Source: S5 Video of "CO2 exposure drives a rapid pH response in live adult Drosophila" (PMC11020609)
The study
The authors image a genetically encoded pH sensor through the ventral abdominal cuticle of living, intact adult female Drosophila and expose the flies to a short CO2 pulse. They compare control flies with flies lacking Imaginal disc growth factors (Idgfs).

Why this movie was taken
It is one of 11 control flies (y w;; tpHusion). Flies were chilled on ice, glued ventral side down in a glass-bottom dish and slightly flattened. The sensor is expressed ubiquitously and tethered to the membrane; it carries superecliptic pHluorin (green, brighter at higher pH) and FusionRed (magenta, relatively insensitive to pH). Single merged confocal view of an egg chamber; the yellow outline marks main-body follicle cells where each channel was measured. 100% CO2 was turned on at 1 min and off at 2 min. Frames are 15 s apart, from 00:00 to 10:00 on the printed clock. Scale bar 50 µm.

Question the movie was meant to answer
Does intracellular pH in the follicle cells change during and after the CO2 pulse, and if so, how and over what time?

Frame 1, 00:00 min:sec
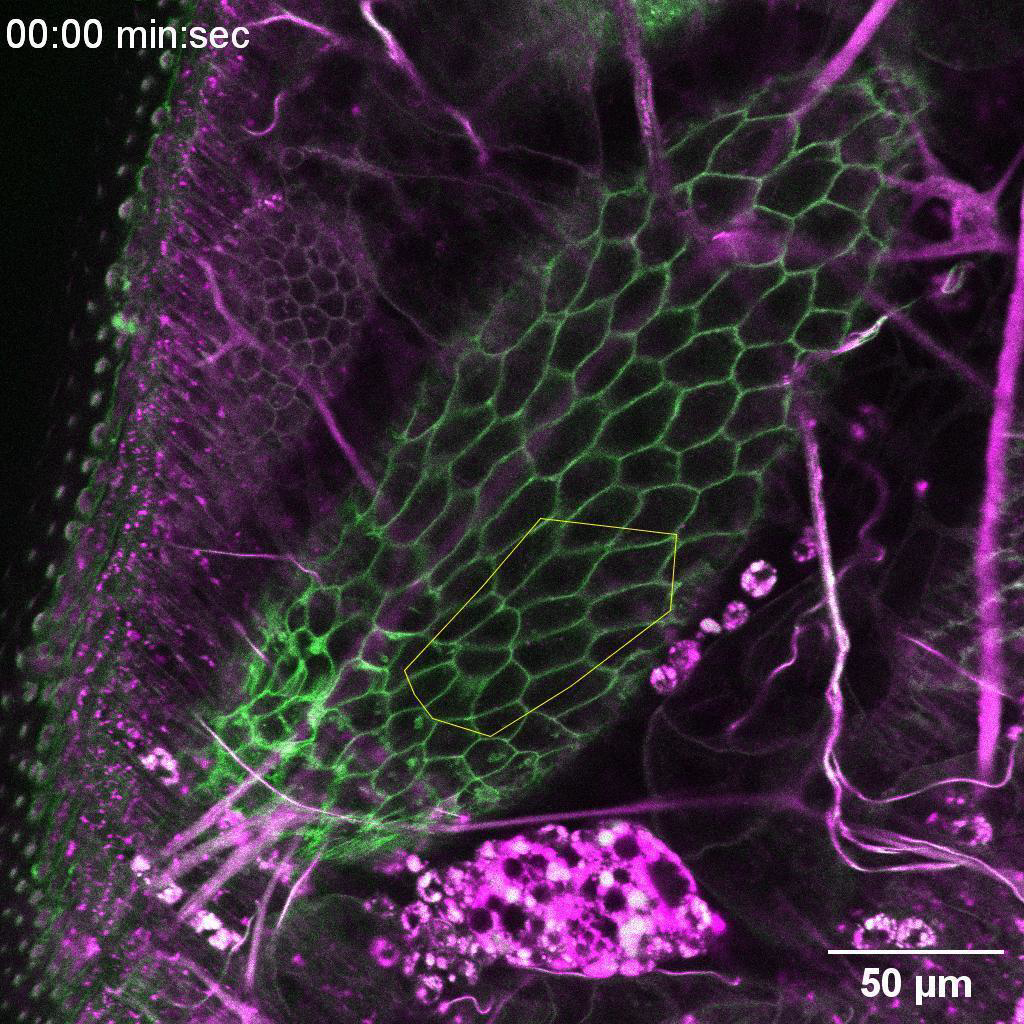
The follicle cells form a one-cell-thick epithelium around the germline of this egg chamber, and late in oogenesis they secrete the eggshell. The sensor is tethered to their membranes, so it traces each cell as a polygon and samples pH beside the membrane. Tracheae, the branching tubes among the organs, carry gas directly to the tissues, so CO2 entering through the spiracles should reach the ovary quickly. In cells generally, CO2 crosses membranes and hydrates to bicarbonate and a proton, a reaction sped up by carbonic anhydrase. The pulse therefore tests how far the follicle cells acidify, and how well they recover by losing CO2, buffering and exporting acid.

Before the gas, pHluorin clearly outshines FusionRed along the main-body cell borders, including the outlined patch, consistent with a resting pH high enough to keep pHluorin fluorescent. The epithelium is continuous, and its large, elongated cells suggest a late-stage chamber. Smaller cells crowded at one pole are brighter, perhaps because their membranes overlap or they express more sensor. A chamber with smaller cells near the body wall, probably younger, has a much weaker pHluorin signal relative to FusionRed. That could mean lower pH, but depth or sensor maturation could also explain it. The droplet-filled, FusionRed-rich cells nearby are probably fat body.

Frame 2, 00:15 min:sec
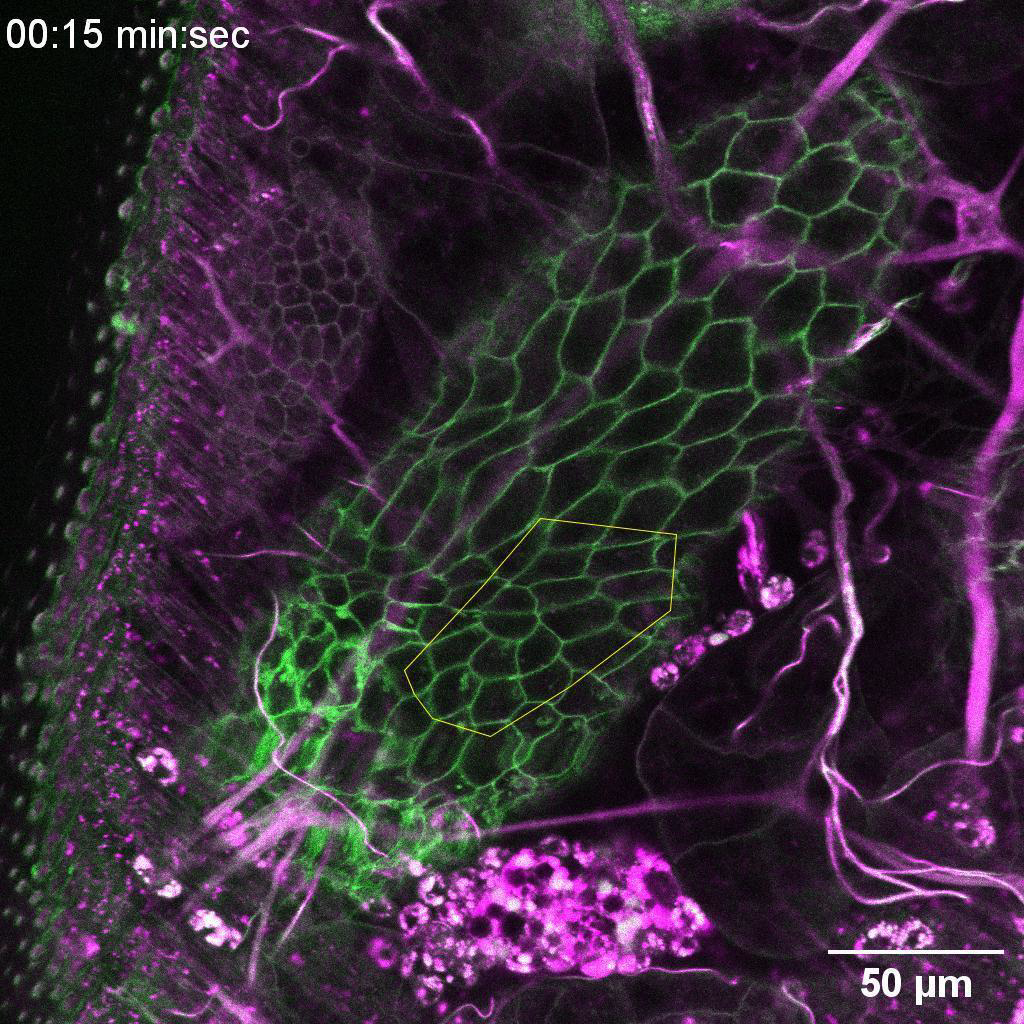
The follicle cells keep their resting pH while the living abdomen moves around them. CO2 is still 45 s away, and pHluorin still clearly outshines FusionRed along the main-body cell borders, with no shift large enough to suggest a pH change.

The egg chamber has slid several micrometres relative to the nearly stationary cuticle. Its bright, crowded pole has moved away from the body wall, and tracheae beside the ovary bend along with the shifting organs. Muscle probably drives this: the ovary's contractile sheaths, the gut or the abdominal wall could each push tissue this far within seconds. The follicle cells seem to be carried along as an intact sheet, and their altered outlines probably reflect a new optical section rather than remodelling.

Because the outline stays fixed, it now covers partly different main-body cells, so their similar signal suggests a fairly uniform resting pH. The presumed younger chamber remains weak in pHluorin, its cause still unresolved.

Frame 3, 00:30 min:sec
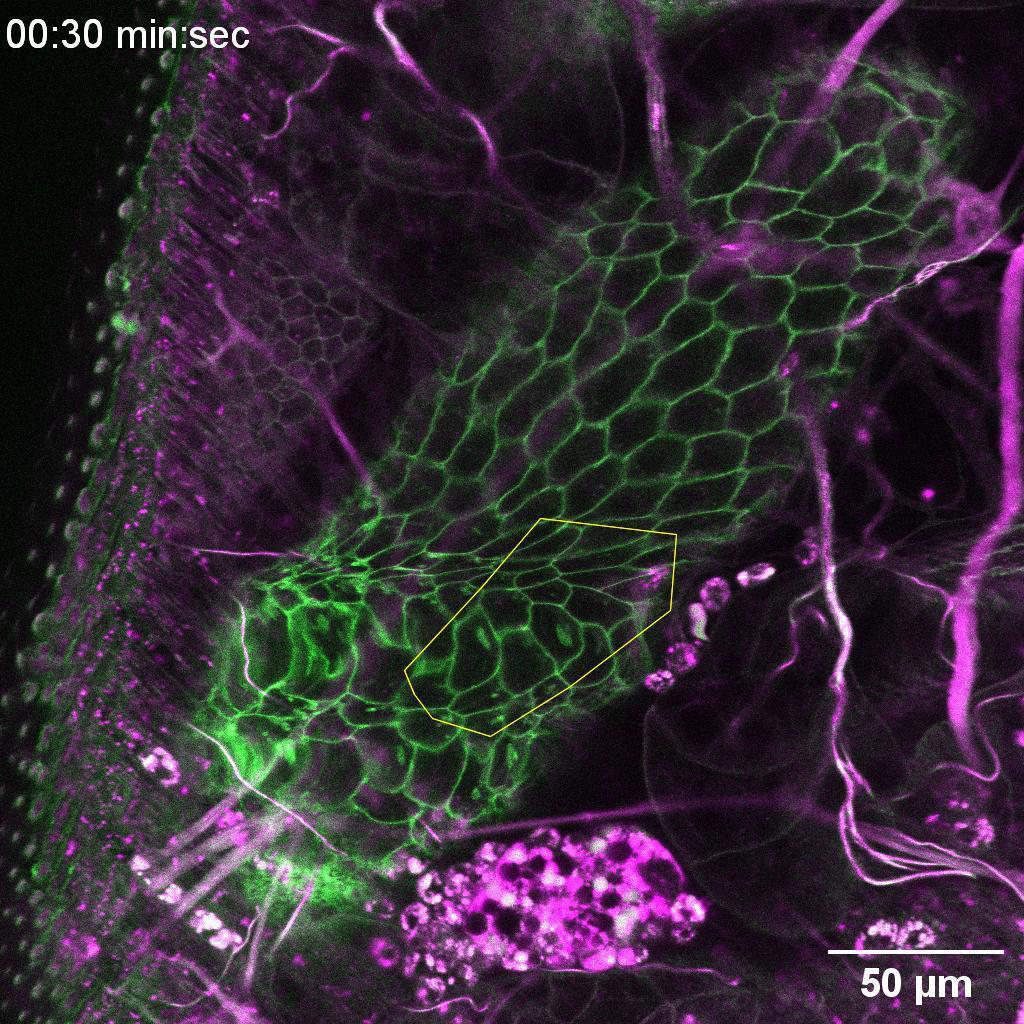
The egg chamber is lurching now, probably under the muscle sheaths that enclose each ovariole and the whole ovary, and it moves while the frame is being scanned. A crease seems to cross it, with narrow, drawn-out cells on one side and large, rounded cells with bright membrane patches toward the crowded pole. These bands lie parallel to the scan lines rather than square to the chamber's long axis, so most of this apparent squeeze is motion distortion and cannot be read as cell strain. Fast movement is plausible: in isolated reproductive tracts, ovarioles contract about 12 times a minute and the ovary's outer sheath about 6 times, without input from the central nervous system (PMC1526757). Displaced tracheae and nearby droplet-filled cells show that the surroundings moved too, and the follicle cells remain joined.

pHluorin still dominates FusionRed at these borders 30 s before CO2, so acidification is not evident. The brighter patches probably reflect more membrane in view, not alkalinization. The outline now spans distorted cells plus a FusionRed-rich spot, which could slightly skew its ratio.

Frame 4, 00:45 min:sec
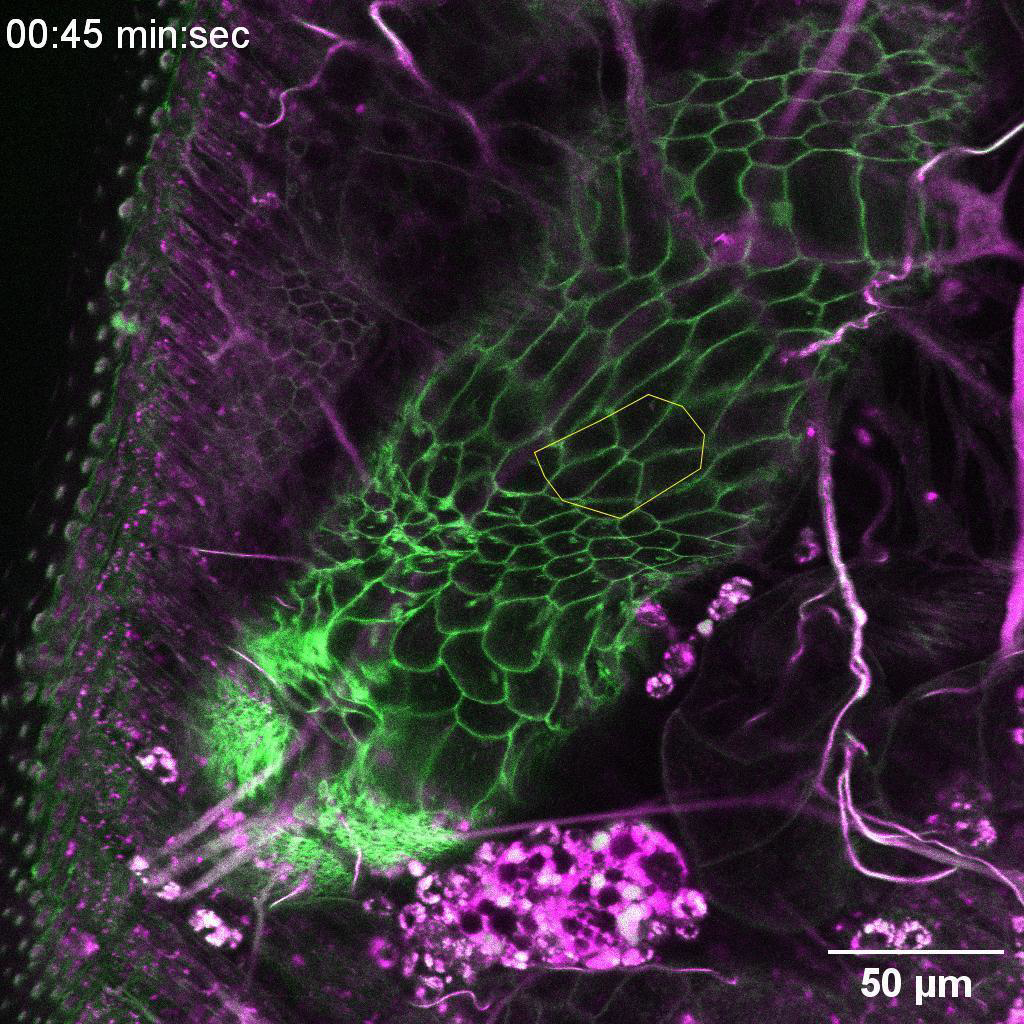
The egg chamber keeps lurching, and its follicle cells are again caught in motion. Small, crowded cells, larger cells bowing toward the pole and one stretched row at the far end form bands that run parallel to the scan lines, cutting obliquely across the chamber. That pattern fits tissue moving with and against the scan, perhaps through more than one contraction, better than a wave of strain travelling along the epithelium. The sheath is still a likely driver, but neither its direction of travel nor the true strain can be read here.

The movement brings dense, pHluorin-rich patches into view at the crowded pole, beyond the epithelium. Their position and brightness suggest nurse cells, the germline cells that supply the oocyte, grazed by the optical section and smeared by motion, rather than follicle cells with a local rise in pH.

pHluorin still dominates FusionRed at main-body borders 15 s before CO2, with the ratio in the outlined patch unchanged, so movement brings no obvious acidification. The measurement outline has moved to a smaller, smoother patch that avoids the crowded band and the FusionRed-rich spot.

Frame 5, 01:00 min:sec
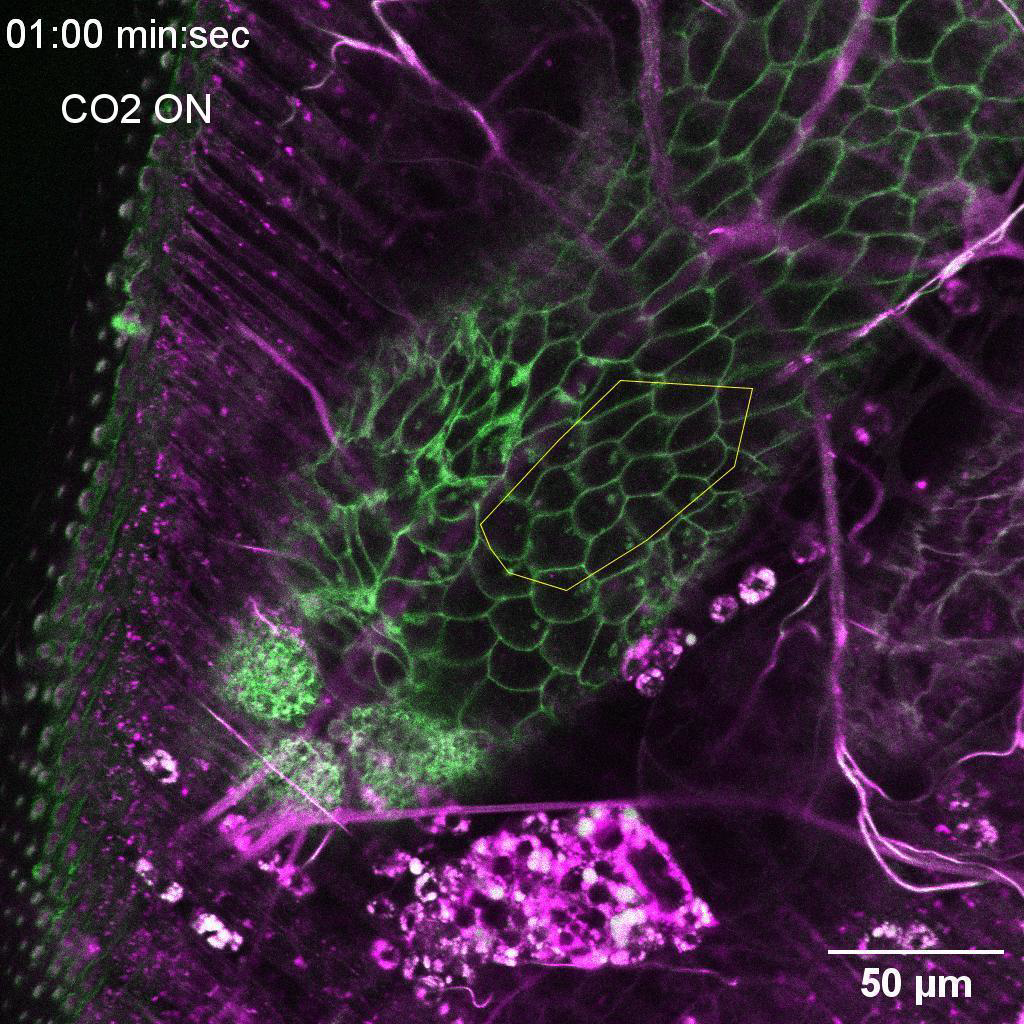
The first acid load is probably reaching the tissue just as CO2 comes on. pHluorin slips relative to FusionRed in the outlined follicle cells (ratio about 1.2, against 1.4 before), and the shift is clearer in the dense bodies at the crowded pole. In two other control flies the ratio has also fallen by this frame, so very fast delivery through the tracheae is believable. Here the tissue has moved as well, so part of the change could come from depth.

The chamber has slid roughly 20 µm away from that pole, and the crowded and stretched bands have gone. Its cells are even, rounded or polygonal and all joined, which suggests that it moved less during this scan rather than that tissue sprang back. The presumed younger chamber has left the plane and striped body-wall muscle has appeared, so the optical section changed too.

The pHluorin-rich bodies are now rounded and mesh-like, about 30 µm across and clustered beyond the epithelium. This supports nurse cells cut near their surface, which would make the crowded pole the chamber's anterior end.

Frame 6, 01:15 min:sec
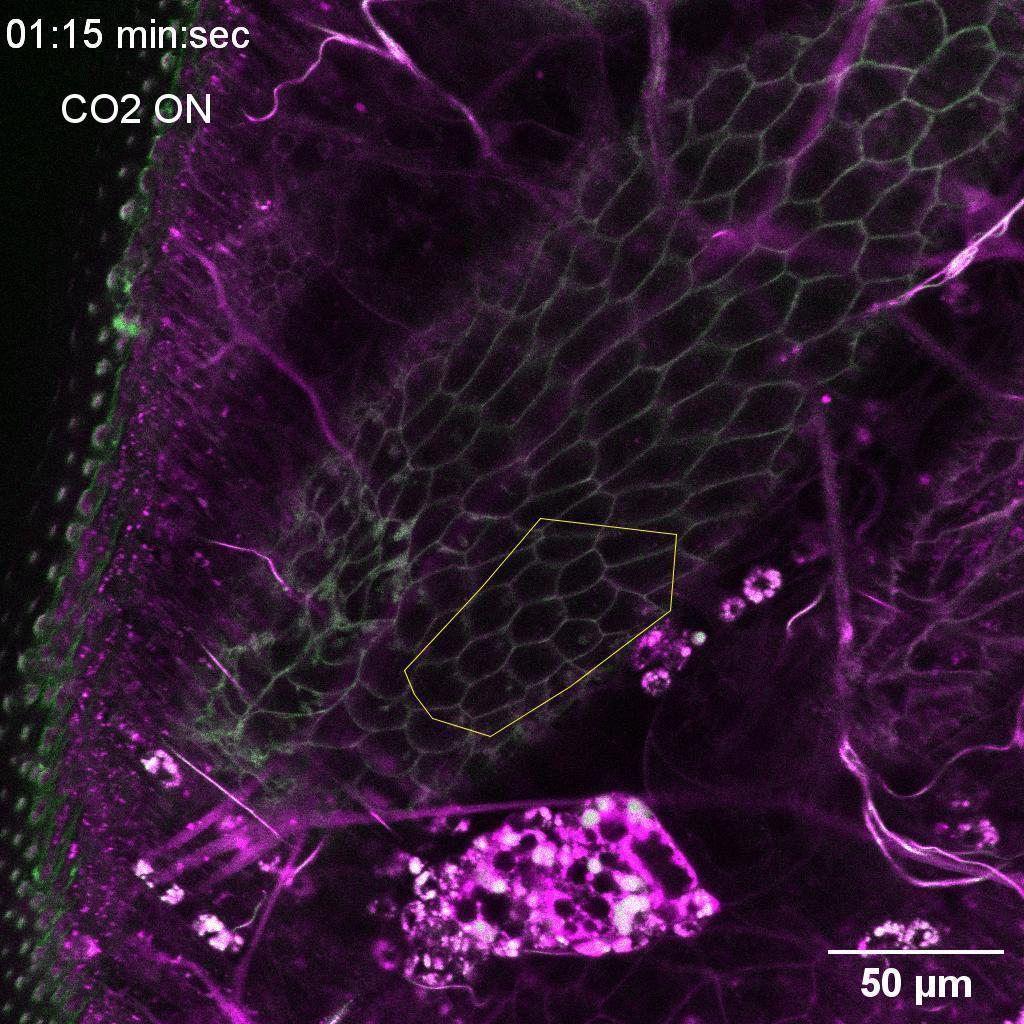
The follicle cells acidify within 15 s of CO2 coming on. pHluorin fades steeply along every main-body border in view, leaving pHluorin and FusionRed nearly balanced, while the FusionRed-rich fat body stays bright and the cuticle signal barely changes. Loss of focus is an unlikely explanation, because the borders remain crisp and continuous. CO2 has probably arrived through the tracheae, crossed the membranes and released protons faster than the cells could buffer or export them; protonation quenches pHluorin. The similar drop across the sheet argues against a slow front spreading from one side. The crowded polar region also fades but keeps relatively more pHluorin, perhaps from denser membrane or slower acidification.

The chamber has also slid tens of micrometres toward that pole, and many main-body cells are now elongated along its axis. Muscle contraction or relaxation under CO2 could do this, but similar motion preceded the gas. The slight paling at 01:00 may have been the onset.

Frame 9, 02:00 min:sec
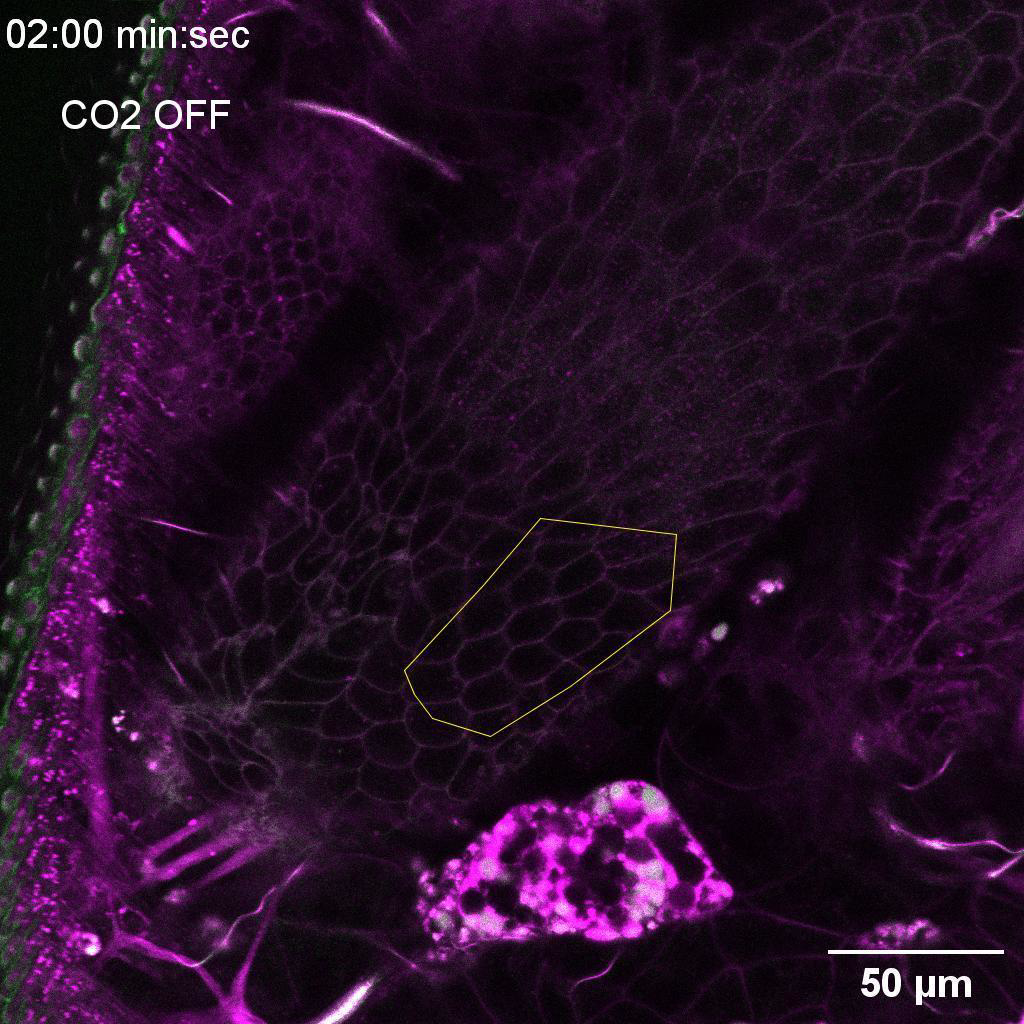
The follicle cells acidify further during the rest of the pulse, but more slowly. After the steep first drop, pHluorin keeps fading along the main-body borders until about 01:45 and changes little after that. FusionRed dominates as the gas goes off, with the ratio down to about 30% of its resting value. CO2 entry and proton release may be nearing balance with buffering and acid export. Alternatively, pHluorin may be so quenched that it barely registers further acidification. The crowded polar region loses most of its remaining pHluorin too. Fat-body granules stay bright in FusionRed while their pHluorin dims, so the acid load is probably not confined to the ovary, although the fat body also changes shape. FusionRed at follicle borders dims as well, perhaps from depth and some bleaching, so absolute brightness is less reliable than the ratio. No recovery is evident yet.

The chamber has also gone nearly still: from 01:15 the outlined cells shift by only 1–3 µm per frame, against tens of micrometres before. Ovarian contractions are myogenic, and the ovariole sheath lacks nerves (PMC1526757), so silenced motor neurons alone would not readily explain this. CO2, low pH or low oxygen acting on the muscle itself is a likelier cause, though the frames cannot tell which. Tracheae leave the plane and a small-celled chamber reappears, probably through slow relaxation or focal drift.

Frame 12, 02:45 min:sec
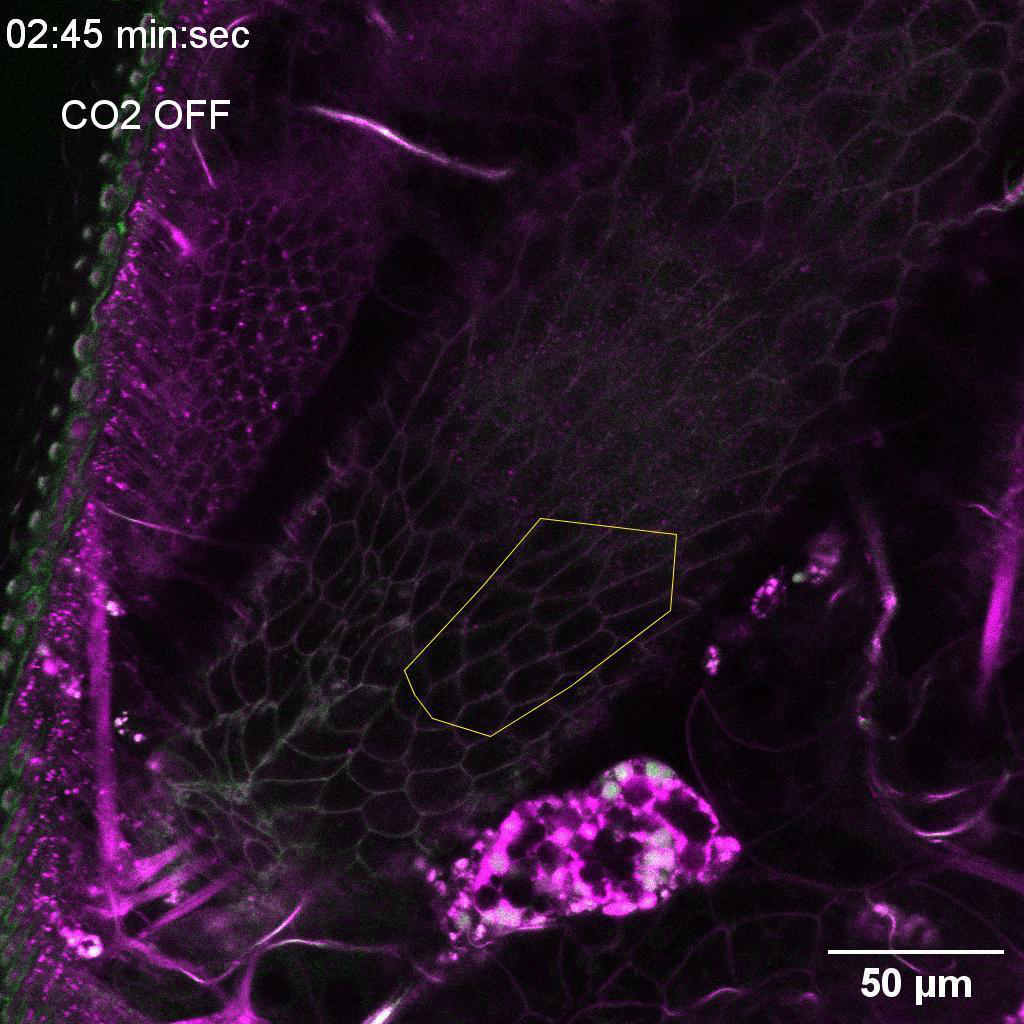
The follicle cells begin to recover from the acid load within about 15–30 s of CO2 going off, but slowly. The pHluorin-to-FusionRed ratio in the outlined patch is lowest at 02:00, edges up at 02:15 and 02:30, and has climbed from about 0.42 to 0.63 by 02:45, while cells toward the crowded pole regain more. These gains are small beside the drop at CO2 onset, so pH is still far below rest. As CO2 washes out of the tracheae and tissue, bicarbonate and protons should recombine and leave as CO2; acid export may help. The slow start could reflect lingering gas or pHluorin's weak response at low pH. The polar lead could mean earlier recovery, or simply more membrane in view.

The smaller-celled chamber remains strongly FusionRed-dominant as more of it enters the plane, its own balance barely above the low point. Outlined cells lengthen slightly along the chamber, and neighbouring fat body and tracheae shift gradually, by less than about 10 µm per frame. This slow drift, without the earlier abrupt lurches, suggests that the ovarian muscle is still inactive.

